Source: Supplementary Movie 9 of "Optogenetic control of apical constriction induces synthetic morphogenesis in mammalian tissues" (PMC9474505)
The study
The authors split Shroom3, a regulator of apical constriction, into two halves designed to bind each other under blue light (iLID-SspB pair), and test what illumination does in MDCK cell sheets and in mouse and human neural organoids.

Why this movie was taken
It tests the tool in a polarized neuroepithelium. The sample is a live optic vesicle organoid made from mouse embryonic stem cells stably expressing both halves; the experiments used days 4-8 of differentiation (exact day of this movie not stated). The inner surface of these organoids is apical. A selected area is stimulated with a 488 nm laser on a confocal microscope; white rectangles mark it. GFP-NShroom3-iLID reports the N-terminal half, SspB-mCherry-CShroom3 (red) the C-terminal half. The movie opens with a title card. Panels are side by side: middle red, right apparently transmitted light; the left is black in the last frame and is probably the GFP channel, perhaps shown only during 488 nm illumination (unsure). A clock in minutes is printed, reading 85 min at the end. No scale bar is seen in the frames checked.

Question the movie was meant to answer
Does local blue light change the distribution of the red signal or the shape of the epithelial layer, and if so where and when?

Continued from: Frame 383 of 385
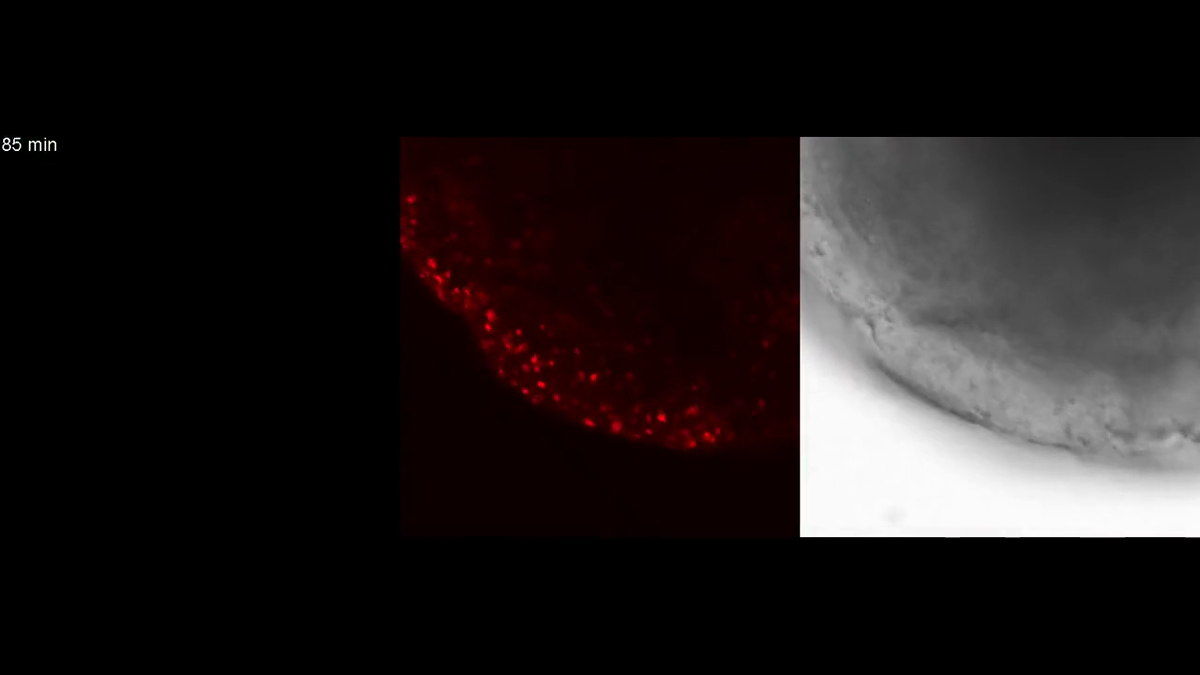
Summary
The optic vesicle neuroepithelium turns apical tension into tissue shape. GFP-NShroom3-iLID marks the lumen-facing apex. Blue light brings CShroom3-mCherry there, and in other epithelia the C-terminal part of Shroom3 recruits ROCK, which activates myosin II (PMC4163662). Cells whose apices narrow can bend the sheet and lengthen.

In the dark (0–10 min), CShroom3-mCherry formed no apical line, while a basal notch slowly sharpened. At 15 min, the first visible stimulation, there was still no clear line and the shape was almost unchanged. By 20 min a faint CShroom3-mCherry line lay on the GFP-NShroom3 line, in the rectangle and just past it, and the sheet had begun to move outward. The basal surface made about half its excursion by 25 min and 70% by 30, then crept to 70 min. The apical surface moved out about half as far, and the layer thickened by about 15%. The line was still intact at 75 min, the first frame without blue light, and gone by 80 min; the bulge lost about half to two-thirds of its excursion by 85 min. Apical shortening is only hinted at by the line's end drawing in, and ROCK or myosin activity was not visible, so that link is inferred. Later passes replay this single trial.

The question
Yes, for both, in this one recording. CShroom3-mCherry gathered on the stimulated apex by 20 min, to about twice the nearby lumen signal by 30 min (frames 287, 331, 375), persisted at 75 min (frames 288, 378) and was lost by 80 min. It was absent at 15 min although GFP was bright (frame 348), and present at 75 min without blue excitation, so bleed-through does not explain it. It is faint and extends past the rectangle; most puncta did not relocate. The layer bent outward and thickened, most of all beneath the rectangle, mainly between 15 and 30 min, and partly reversed after light ended (frames 293, 338, 383). The fold was already remodelling (frame 345), but close to the notch and more slowly. Focal shifts remain possible, and there is no unstimulated or single-half control.

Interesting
1. Most visible CShroom3-mCherry sits in puncta that lack GFP counterparts and grow larger on the stimulated side, partly before light. They may be lysosomes, where mCherry stays fluorescent in other cells (PMC3931630), or aggregates unavailable for recruitment. I am fairly sure they are a separate pool, but unsure what they are. Test with LAMP1 or LysoTracker, photobleaching recovery and an mCherry-only line.

2. The sheet moves outward nearly as a whole in the first five minutes and thickens mainly afterwards. Apical narrowing may first raise curvature, with cell lengthening following as tension continues. Confidence is moderate, because cell outlines are not resolved and focus could contribute. Test with z-stacks, a membrane marker and laser cuts of the apical surface.

3. The CShroom3-mCherry line vanishes between 75 and 80 min, when only a quarter to a third of the bulge has gone. Release may be quick, while myosin dephosphorylation and elastic unbending are slower. I am moderately sure of the order, but the exact end of illumination is not shown, so the lag cannot be timed. Test with frames every few seconds after light ends, fixation for phospho-myosin at intervals, and a ROCK inhibitor added when light ends.

